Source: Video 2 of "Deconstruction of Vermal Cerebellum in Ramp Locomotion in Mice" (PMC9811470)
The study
The authors image calcium activity in the superficial layer of the cerebellar vermis (lobule V) of freely moving adult male C57BL/6 mice, using a head-mounted one-photon miniature microscope, while the mice walk on flat ground and on ramps.

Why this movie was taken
It accompanies an experiment meant to record Purkinje cells and molecular layer interneurons together. AAV-CaMKIIα-GCaMP6s, which labels both types, was infused at the cerebellar surface. GCaMP6s brightens when calcium rises. The authors tell the types apart by shape: striped dendrites are assigned to Purkinje cells, small cell bodies to interneurons. The text cites this video for Purkinje cells. It is one greyscale panel, with no labels, clock or scale bar; it looks like a ΔF/F0 movie (change relative to the session mean), but this is not stated. Images were acquired at 30 Hz; playback speed, any cropping and the mouse's behaviour during the clip are not given. About half of the 700 frames are repeats.

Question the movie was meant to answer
What shape are the calcium signals in the field, and where and when do they change?

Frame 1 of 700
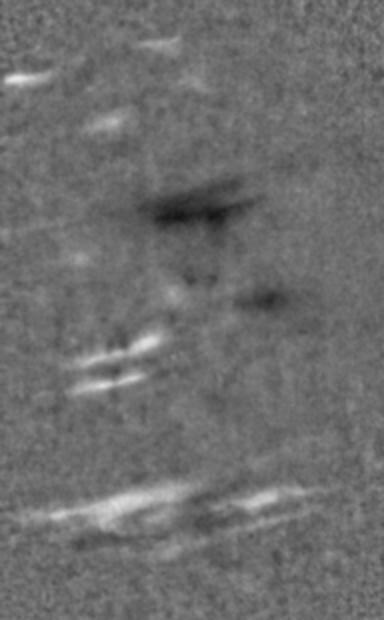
The field is the molecular layer of vermal lobule V, where Purkinje cells spread their dendrites. Each Purkinje arbor is a flat fan in the sagittal plane, so from the surface it is seen edge-on as a narrow stripe, with neighbours stacked in parallel. In other work, a climbing fibre from the inferior olive fires a complex spike that floods the arbor with calcium; parallel fibres, crossing the fans, give weaker and more local inputs. Interneurons between the arbors inhibit the Purkinje cells. GCaMP6s reports calcium in both types, so the movie can show which stripes or small somata become active, and whether neighbours do so together.

Already several dendrites hold calcium above their reference level: two parallel stripes mid-field, a longer, broader group below them, and short segments near the upper edge. Their shared tilt fits Purkinje arbors; the broad band probably merges several, as one-photon light blurs depth. Most of the field sits at baseline. Two dark patches, the larger elongated along the same axis, are probably dendrites below their session mean if this is ΔF/F0, rather than inhibited cells; vessel or motion effects remain possible. A few faint, rounded spots could be interneuron somata, but one frame cannot settle that.

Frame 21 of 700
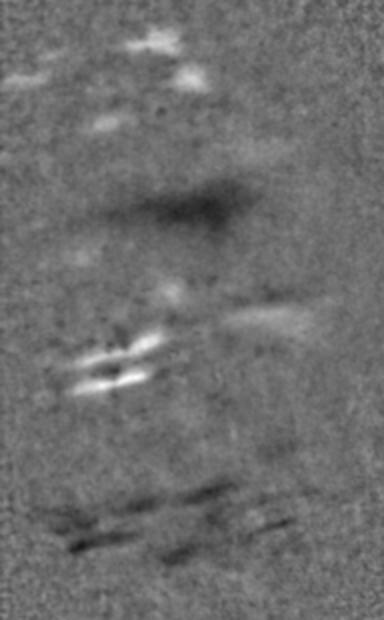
The Purkinje dendrites are changing calcium independently of one another. The lower group loses its signal gradually, then drops faster late in the interval, leaving several dark stripes along the same axis. This looks like calcium being cleared after earlier activity, slowed by GCaMP6s's lingering fluorescence. Dendrites that have just been bright falling below reference supports reading dark stripes as calcium below the session mean, not as evidence of inhibition. The mid-field pair stays in place, which argues against a shift of the whole field.

Meanwhile, the lower dendrite of that pair brightens sharply and then begins to fade, while its neighbour barely changes. Another dendrite rises on the opposite side of the field, beside a dark patch. These rises probably reflect climbing-fibre input, though no spikes are resolved here. Near the upper edge, a compact rounded source brightens early and stays bright, a candidate interneuron soma; just above it, a branched, irregular source follows later and could be either cell type.

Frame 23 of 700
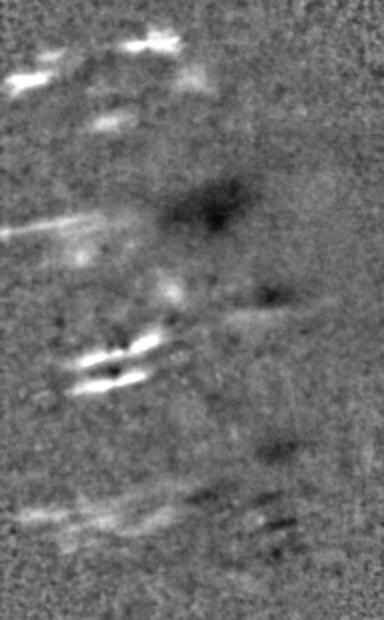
Several Purkinje dendrites now gain signal almost together, so the independence described earlier is only partial. In the lower group, dendrites on one side go from below to above reference, some of the new stripes lying between the former dark ones. Both members of the mid-field pair brighten in place, short segments near the upper edge strengthen, and a long, thin dendrite appears beside the large dark patch, which loses its tapered end.

A rise this abrupt along whole stripes could reflect near-synchronous climbing-fibre input. In other work, electrical coupling among olivary neurons synchronises Purkinje cells within a microzone (PMC3747314). But the fine texture of the empty background strengthens by about 40% in the same step, so part of the rise belongs to the whole field. The pair has not moved, which excludes a sideways shift, not a momentary change in focus or brightness.

The event is nevertheless selective: the lower group's opposite side stays dark and the dendrite that rose across the field fades. The rounded interneuron candidate dims slightly too, so it is not simply following these dendrites.

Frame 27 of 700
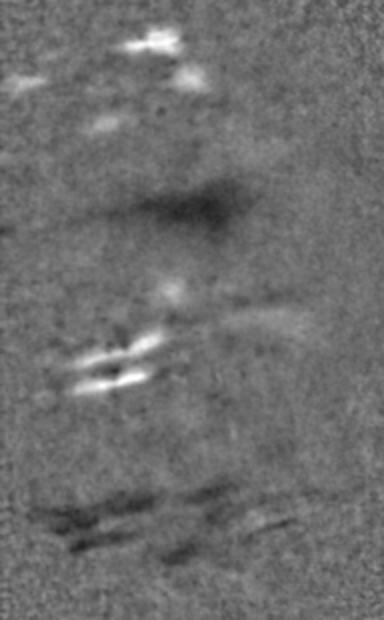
The co-activation was brief: most dendrites that had just joined it lose their calcium signal almost at once. The lower group drops below reference in a single step, then darkens further as its parallel dark stripes return; the thin dendrite beside the large dark patch fades away, and that patch regains its tapered end. The mid-field pair dims only partly, so these Purkinje cells probably carry calcium from earlier, stronger or repeated input.

The first drop looks too quick for GCaMP6s, which normally takes a large fraction of a second or more to fade, unless playback is accelerated or frames are skipped. That weakens the earlier climbing-fibre reading: the unmoved pair rules out a sideways shift, but not a momentary change in focus. The rounded interneuron candidate also recovers as the dendrites fall, so its dip may share that cause rather than show independent firing.

Across the field, the faint dendrite below the smaller dark patch persists and broadens, while that patch fades, a more gradual change that better suits real calcium activity.

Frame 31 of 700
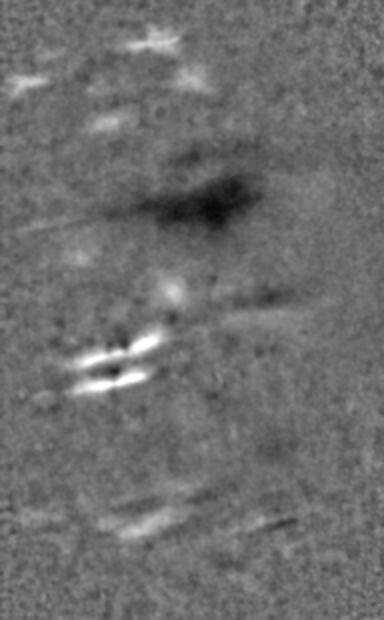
Part of the same set of Purkinje dendrites gains calcium signal again, partly repeating the earlier co-activation at lower strength. One side of the lower group switches abruptly from dark stripes to a bright central band, the mid-field pair brightens in place, a short segment near the upper edge strengthens, and the thin dendrite reappears faintly as the large dark patch loses part of its tapered end.

A recurring ensemble would fit neighbouring Purkinje cells sharing synchronous olivary input, and GCaMP6s can rise this fast. But the rounded interneuron candidate and the branched source above it dim as the dendrites rise. Inhibition of those cells is possible, but a recurring focus change, perhaps from the animal's movement, could also explain the opposite signs. A rounded spot beside the mid-field pair brightens slightly, so compact sources do not all respond alike.

Across the field, the faint dendrite narrows while a dark stripe returns beside it, so my earlier preference for real calcium activity there is weakened.

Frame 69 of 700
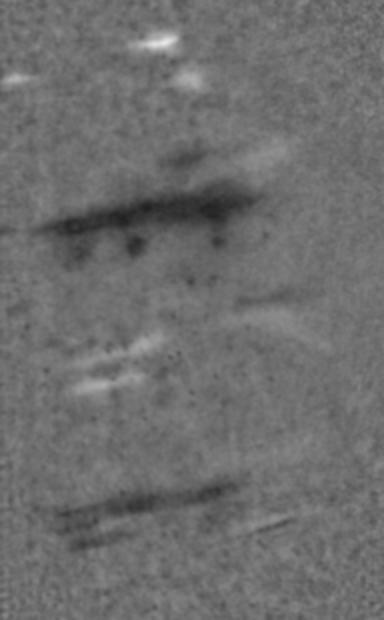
Purkinje dendrites lose signal across most of the field. The lower group flickers dark, brightens, gains a second set of stripes on its opposite side, then fades below reference, leaving long dark stripes. The mid-field pair peaks about when those stripes do and outlasts the group; its two members then fade together over a similar time and remain only weakly bright.

The slow fall fits calcium clearance and GCaMP6s decay, but it is not only a property of these cells. The fine background texture loses more than half its strength over the same period and several compact sources dim with it, so a field-wide fall in diffuse fluorescence, or slow defocus, probably contributes.

The large dark patch lengthens into a complete stripe, probably as more of that arbor, or aligned neighbours, drops below its mean, and a second dark stripe shows above it. Small round dark spots emerge beside it, possibly interneuron somata at low calcium; vessels or processing could also produce them.

The rounded interneuron candidate fades to about half but remains visible. The branched source above it narrows into a short stripe, now favouring a Purkinje dendrite. Across the field, the faint dendrite brightens and dims repeatedly, out of step with the pair.

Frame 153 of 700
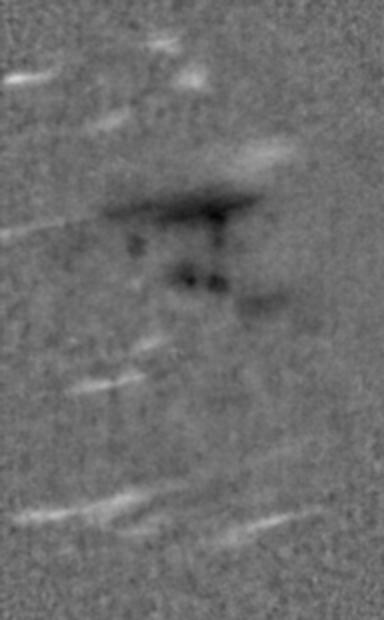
The mid-field Purkinje dendrites regain some calcium, then part company, while the lower group follows a different course. Both members brighten early, probably from renewed climbing-fibre input; the upper then declines steadily, whereas the lower makes several small, separate rises and ends near its starting level. The lower group is mostly dark or near reference, but a few of its stripes brighten weakly about a quarter of the way through, one side brightens repeatedly, and long stripes rise again at the end. The two groups are therefore not locked together, which argues against one focus change driving both. The rounded interneuron candidate is brightest when the lower group's long stripes are dark, so that link remains unexplained.

Two small round spots below the large dark patch darken early and stay dark, while the smaller elongated patch beside them darkens and then recovers. A dark branch also leaves the large patch across the dendritic axis, which fits a branching vessel better than an edge-on Purkinje arbor. My reading of that patch as dendrites alone was thus too narrow, although a thin bright dendrite again replaces its tapered end.

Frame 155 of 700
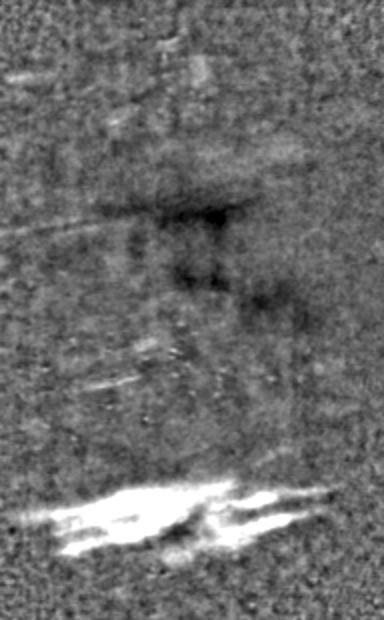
The lower group of Purkinje dendrites brightens together in the strongest event so far. The long stripes that had just begun to brighten surge within two frames into broad, saturated bands, and dendrites on both sides of the group take part, whereas the earlier co-activation left one side dark. The mid-field pair, only a short distance away, does not surge: its lower member narrows and is slightly weaker, and its upper member is little changed. A sudden rise confined to adjacent arbors probably reflects near-synchronous climbing-fibre input to one local cluster; in other work, synchronous Purkinje cells form parasagittal microzones about 200 µm wide (PMC3747314).

The surge is local in strength, but not the only change. In the same step, the fine background texture roughly doubles in strength and changes its pattern throughout the field. Light scattered from many active arbors, a small depth movement or the image processing could do this, so the burst's full size may not be calcium in these stripes alone.

Saturation and one-photon blur merge the arbors, so cells cannot be counted. A dark gap remains inside the cluster, perhaps a silent dendrite or a vessel. A rounded spot brightens just below it, either an interneuron soma or part of an arbor. The earlier interneuron candidate dims slightly, but the changed background makes weak changes unreliable.

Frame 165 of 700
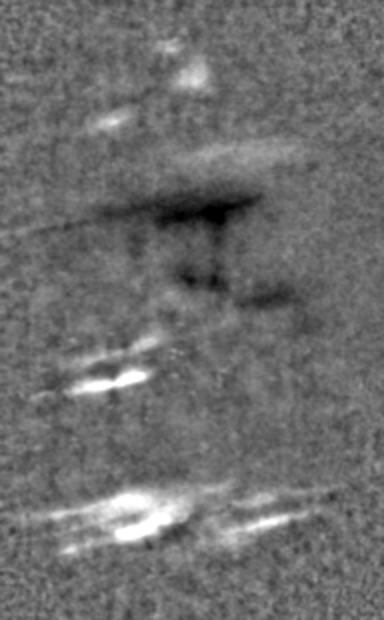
The lower Purkinje cluster is now clearing its calcium, while the mid-field pair begins a response of its own. The lower dendrites fade progressively rather than in one step, and the merged band separates into stripes, with two central segments staying brightest. These probably took up more calcium or received further input, as in a decay after synchronous climbing-fibre firing. The pair's lower member jumps up while the cluster is fading and keeps brightening; its upper member rises more weakly. This offset supports separately timed inputs, although softening grain and wider stripes leave room for a focus contribution.

The rounded spot below the cluster fades with it, now favouring part of an arbor or blurred dendritic light over an independent interneuron. The dark gap also lightens, so background subtraction may have exaggerated what I called a silent dendrite or vessel. The earlier interneuron candidate brightens again as the thin dendrite beside the large dark patch turns dark, repeating their unexplained opposition.

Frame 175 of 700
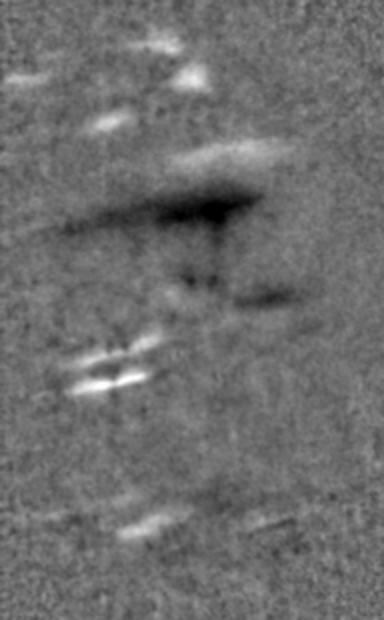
The lower Purkinje cluster finishes clearing its calcium. Its dendrites dim smoothly and together with no new jump, as expected of calcium removal and GCaMP6s decay after one shared burst of input, probably from climbing fibres. Of the two brightest central segments, the upper almost disappears while the lower remains. It need not have received further input, as I suggested earlier, because saturation hid how much higher it may have started. A diffuse dark area and a thin dark stripe appear on one side as dendrites there fall below reference.

The mid-field pair keeps its later timing: its lower member passes its peak and narrows, while the upper holds or gains slightly, so the upper does not always fade first.

Near the upper edge, the branched source and a short dendrite at the field margin brighten early, and the broad dendrite above the large dark patch strengthens gradually. The interneuron candidate stays bright throughout, so it does not follow the cluster's decay.

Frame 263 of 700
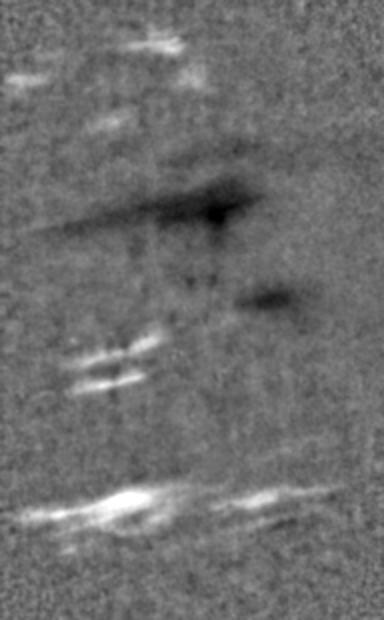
The lower Purkinje cluster goes mostly quiet and then surges together again. Its last bright central segment falls below reference, leaving dark stripes that slowly lighten, except for one central stripe. One dendrite on the cluster's opposite side escapes this quiet: it brightens alone soon after the burst has cleared, and again more weakly midway. Stripes on the first side then begin to rise, and dendrites on both sides surge late in the interval, the brightest partly overlapping the central dark stripe. A second strong rise in one local group strengthens the case for shared climbing-fibre input, but the background texture again changes its pattern in that step, so a field-wide contribution remains. The mid-field pair fades slowly to a plateau and brightens only slightly during the surge.

Other dendrites keep their own timing. The broad one above the large dark patch peaks early and clears. Later, the dendrite by the smaller dark patch brightens transiently, masking that patch. The thin dendrite beside the large patch rises before the surge and is dark during it, so it is not a fixed member of the earlier ensemble.

The interneuron candidate peaks while the cluster is dark, but it has already faded before the surge, so simple opposition does not explain its timing.

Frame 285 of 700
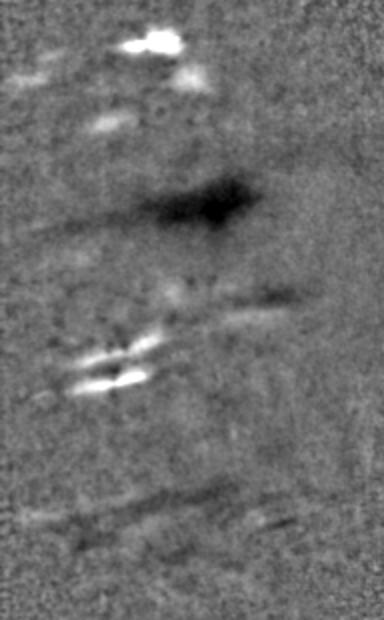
The lower Purkinje cluster clears its calcium while the mid-field pair begins to respond, the same order as after its first strong burst. After a brief hold, in which one side brightens a little more, the merged arbors fade into separate stripes and end as a dark band below reference. The pair's lower member jumps partway through this decay, about ten frames after the surge compared with four the first time, and stays bright; the upper strengthens later and less. The repeated order could reflect staggered climbing-fibre input to neighbouring groups, but two cases do not establish a sequence. As the cluster turns dark, the fine background texture strengthens by about half across the field, so the upper member's late, slow rise may be partly shared with everything else.

Near the upper edge, the branched source saturates into a rounded body with a striped tail, making my dendrite-only reading too narrow: a soma may overlap a dendrite. The interneuron candidate brightens unevenly, starting while the cluster is still active. Late on, a dendrite rises along the edge of the smaller dark patch and a faint rounded spot appears nearby, its cell type unclear.

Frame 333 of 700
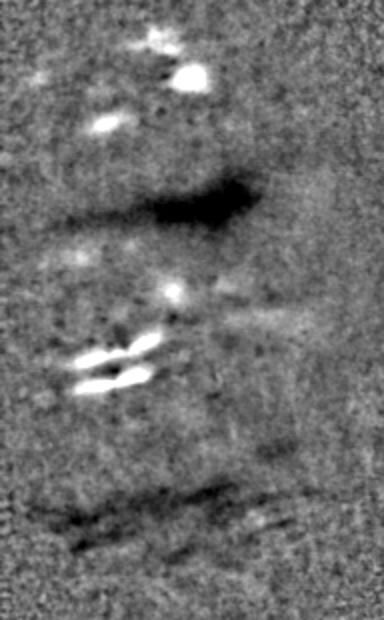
The mid-field Purkinje dendrites stay bright while the lower cluster lies below reference, but the change behind this is largely field-wide. The pair's upper member catches up with the lower early on and both then saturate, which may hide a decline. Over the same frames the interneuron candidate, a fainter spot beyond the pair and the fine texture of the empty background all strengthen, the texture by about 60%. Diffuse fluorescence has therefore probably risen over the whole field, and the pair's high signal cannot be credited to climbing-fibre input alone. Widespread parallel-fibre and interneuron activity is one candidate: in other work, locomotion raises calcium in most lobule IV/V granule cells and in interneurons (PMC3411825). Focus or blood volume are others.

The lower cluster drops into several dark stripes and, apart from a brief partial lightening midway, stays there, moving opposite to the rest of the field.

The branched source just above the candidate fades and breaks into irregular patches against the general rise, so they are probably separate cells. The spot beyond the pair's upper end persists, a second interneuron candidate by shape alone.

The dendrite beside the smaller dark patch flares briefly and fades, yet the patch does not return. That favours reversible low dendritic calcium there over a fixed vessel shadow.

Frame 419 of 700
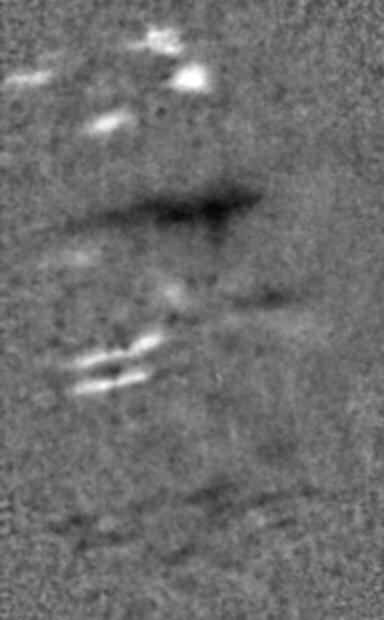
The Purkinje dendrites remain in the same divided state, with the mid-field pair above reference and the lower cluster below it, but the whole field is now relaxing. The cluster first darkens further, then its stripes return almost to baseline without a new burst. Both members of the pair lose about 40% of their signal, and the fine background texture weakens by the same fraction. Frame-to-frame noise hardly changes, so reduced display contrast is a poor explanation; a slow fall in diffuse fluorescence, or a drift in focus, fits better. The pair's fading is therefore not evidence of calcium clearance in those two cells. My earlier decay readings that coincided with softening texture may likewise be too strong.

Changes that run against this relaxation are more trustworthy. A short dendrite at the field margin near the upper edge brightens and lengthens, probably gaining calcium from its own input. The smaller dark patch returns as a dark stripe, so its earlier absence was temporary, which supports fluctuating dendritic calcium. The tapered end of the large patch also fades and then returns.

Both interneuron candidates hold or rise at first and then fall together. The second loses about two thirds of its peak and the first about a quarter, so they follow the field-wide course and give no sign here of separate drives.

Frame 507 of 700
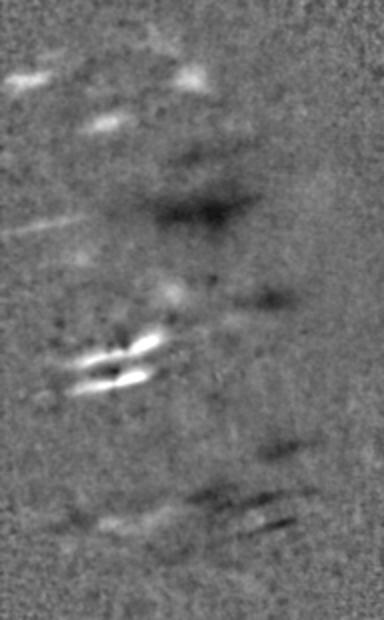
The Purkinje dendrites hold their divided state until late, when one side of the lower cluster regains calcium. The cluster first darkens into long stripes. Then dendrites on one side rise modestly above reference while the others stay dark, so they can take part separately as well as in the full bursts seen earlier. The mid-field pair stays bright, but its lower member dips and then recovers, probably with renewed climbing-fibre input.

The first interneuron candidate stays bright until the cluster partly rises, then fades, and the branched source above it nearly disappears. The pair stays bright and the background texture weakens only slightly, so this is not just field-wide fading. Midway, though, that source strengthened as a stripe while the margin dendrite and the thin dendrite beside the large patch faded; later these relations reversed. Such repeated opposition could reflect distinct inputs, but a recurring focus change remains possible.

The large patch loses its tapered end. Its upper part also lightens abruptly, leaving only a thin core, before partly refilling, while the dark stripe seen above it earlier returns. A rigid vessel shadow would not change this fast, so a dendrite overlying or overlapping the dark core probably gained calcium briefly. The dendrite by the smaller patch flares once before that patch returns.

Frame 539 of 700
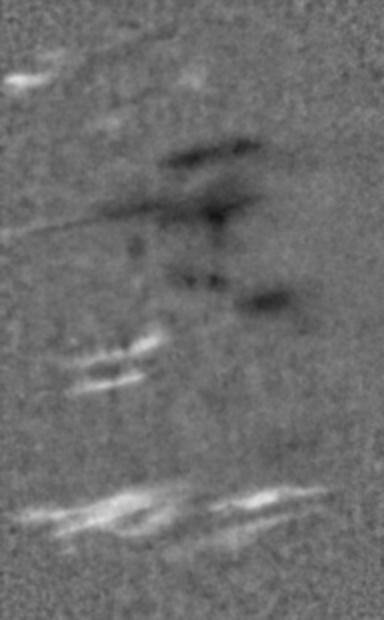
The lower Purkinje cluster moves from partial to shared activity in steps. One dendrite on the previously dark side brightens first; dendrites on the opposite side then strengthen, and both responses fade before many stripes rise together at the end. The brightest stripe on the later side had been below reference. Staggered climbing-fibre inputs followed by more synchronous input could explain this order. Unlike two earlier surges, this one comes while background texture is weak, so a strong texture is not a requirement.

Meanwhile the mid-field pair, the broad dendrite and both interneuron candidates fade. The pair and the background texture each lose about half their strength, so most of the pair's fall belongs to a field-wide decline and cannot be read as calcium leaving those cells. The margin dendrite fades much less, which shows that not every source follows that decline. The branched source briefly recovers as a stripe, then fades.

The stripe above the large patch darkens against the weakening background, supporting lower dendritic calcium. The patch's tapered end returns and the thin dendrite weakens before the cluster surges, the reverse of their earlier pairing, which argues against one fixed focus change.

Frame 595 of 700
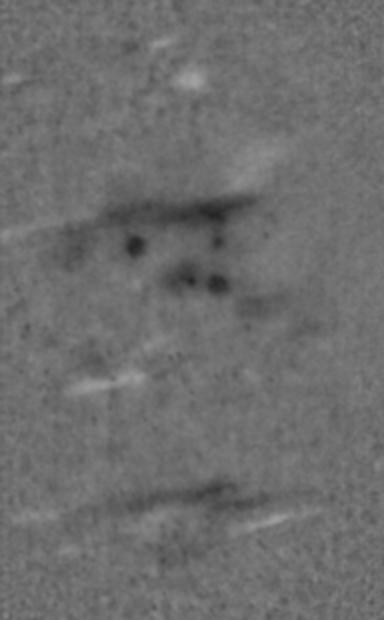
The lower Purkinje cluster reaches the peak of its burst and then ends it in stages, and the mid-field pair responds during the decay. One upper dendrite fades while the opposite side strengthens to near saturation; a lower dendrite beside it then brightens before the whole cluster dims and a dark stripe spreads through it. The pair's lower member had been fading, but it jumps about twenty frames after the peak and brightens again once the cluster is quiet, while the upper member sinks almost to baseline. This is a third cluster-then-pair sequence, but the delay has grown from about four frames to ten and now about twenty, and the second rise needs no cluster burst. A loose link between their climbing-fibre inputs fits better than a fixed sequence.

The stripe above the large patch fades as the broad dendrite beside it faintly recovers, again fitting fluctuating dendritic calcium. The first interneuron candidate brightens slightly as the cluster darkens. Late on, the pair's lower member loses its second rise while the round dark spots sharpen and the branched source returns as a faint stripe, so a focus change may contribute. The spots' fixed positions fit somata or vessels.

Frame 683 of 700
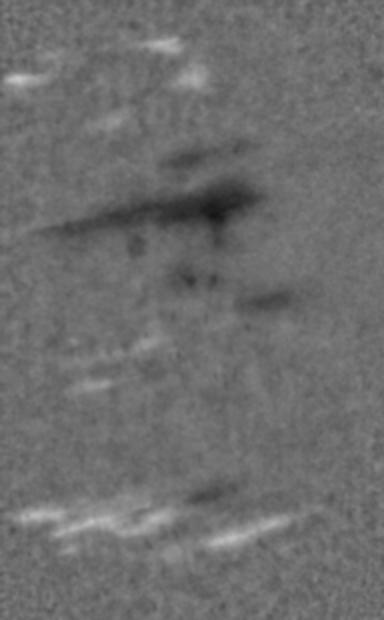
The Purkinje groups now overlap in activity: the mid-field pair rises while the lower cluster is only partly active. The pair's upper member recovers first and the lower follows, until both are bright as cluster dendrites join stepwise. The pair then fades, and its lower member flares again in the same step as one side of the cluster brightens. That side strengthens once more a little later, before the opposite stripe takes over. Simultaneous rises do not fit the fixed cluster-then-pair order; climbing-fibre inputs that are loosely linked and sometimes coincide fit better. One stripe inside the cluster stays dark throughout, so neighbouring arbors are not all recruited.

The first interneuron candidate stays bright through the cluster's surge, and the branched source and margin dendrite brighten too, so their earlier opposition to the cluster is not obligatory. The broad dendrite disappears as the dark stripe above the large patch returns, probably through falling calcium. The tapered end returns late, replacing the thin dendrite. The round dark spots weaken although the background texture is no weaker than before, so a general loss of contrast cannot explain them; somatic calcium or focus could.

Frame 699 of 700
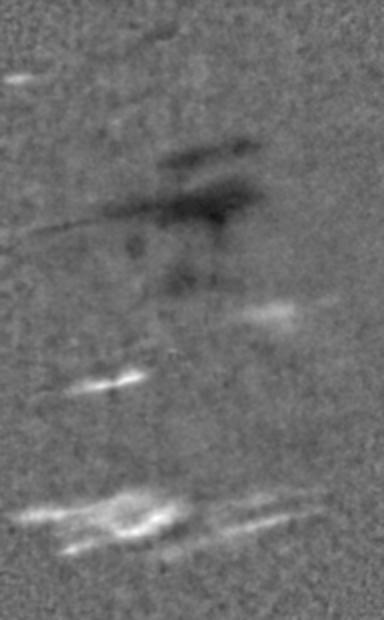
The lower Purkinje cluster surges again, and dendrites elsewhere follow about four frames later. One side of the cluster had stayed bright while the opposite stripe faded; both then strengthen abruptly, and a second stripe joins beside the dendrite that had stayed dark, which now lightens almost to baseline. That cell may have been recruited late, or blurred light from its neighbour may mask it.

The mid-field pair's lower member then flares while the cluster is still bright, together with the dendrite beside the smaller dark patch; the upper member does not join. Closely spaced climbing-fibre inputs to separate groups could explain this. The overall strength of the background texture hardly changes, so neither this flare nor the patch's dark-to-bright change is part of a field-wide rise like the earlier long one.

The branched source declines through the surge and falls below reference, and the stripe above the large patch darkens, so a focus change may contribute. The first interneuron candidate fades too. The movie ends with striped dendrites active in flexible local groups, while interneuron identity and climbing-fibre drive remain inferences.

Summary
In the cerebellar molecular layer, Purkinje dendrites appear as parallel stripes. Their calcium can rise with climbing-fibre or parallel-fibre input and then clears. Times are frame numbers, because playback speed is unknown.

Dendrites in the lower cluster and the mid-field pair began above reference (frame 1). The cluster fell below it, joined brief co-activations at about frames 23 and 31, and was dark again by frame 69. It surged strongly by frame 155, sparing the pair, and had largely cleared by 175 as the pair's lower member responded. It surged again near 263 and cleared by 285. From about 285 to 507 the pair stayed bright and the cluster mostly dark, while diffuse signal rose and fell across the whole field. The cluster regained calcium in steps (507–539), faded by 595, and overlapped with the pair in the intervals ending at 683 and 699.

Purkinje cells therefore showed fast events in local, flexible groups on top of a slow field-wide change. Abrupt shared rises probably reflect synchronous climbing-fibre input, which was not measured. The slow change is not simple display scaling; widespread activity, blood volume and focus remain possible causes.

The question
Partly answered. The shape is clear: most signals are long, narrow stripes with a shared tilt, fitting Purkinje dendrites seen edge-on (frames 1, 175, 507). Fewer are compact and rounded, notably one near the upper edge, a candidate interneuron (69, 175, 507).

Place is also clear. The lower cluster, mid-field pair, upper-edge sources and dendrites around the dark patches change at fixed positions. The cluster's switches show best at 1, 69, 155, 175, 263 and 699. The pair's long bright period (333–507) is shared with the interneuron candidates and the empty background, so it is not a signal of the pair alone.

Timing is established only as relative order. Without a clock, behaviour or the reference used, event rates, links to locomotion and true calcium levels remain unknown. Blur and saturation prevent cell counts.

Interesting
1. *Neighbouring groups that are loosely linked.* The cluster surged without the pair (155), yet the pair's lower member tended to jump soon afterwards. Eight of nine abrupt cluster rises had such a jump within about 20 frames, roughly twice the number expected when the traces are shifted against each other. Exact counts depend on the threshold chosen. Delays ran from none to over 20 frames, so there is no fixed sequence. They may be separate olivary microzones with partly shared drive: unsure. Record complex spikes in both groups over a longer session, and map zebrin bands.

2. *A slow field-wide rise that looks like sustained activity.* From about 285 to 507 the pair, both interneuron candidates and the fine texture of the empty background were all raised, peaking near 360, while the cluster moved the opposite way. Texture strength alone predicts about 90% of the variance of the pair's upper member. A companion movie that matches this one in time (Supplemental Video 3) shows many small cell bodies brightening over the same period. In other work, locomotion raises granule-cell and interneuron calcium widely in lobule IV/V (PMC3411825), so behaviour is a good candidate, but none is shown here. The shared rise is clear; its cause is not. Align raw fluorescence with gait and image a calcium-independent reference.

3. *A dark patch that may mix dendrite and vessel.* The large patch sends a branch across the dendritic axis (175), yet its tapered end comes and goes, replaced by a thin bright dendrite (507), and its upper part lightened abruptly and partly refilled near frame 489. Blood-volume changes during movement could contribute. This is a guess; label vessels with a dye.

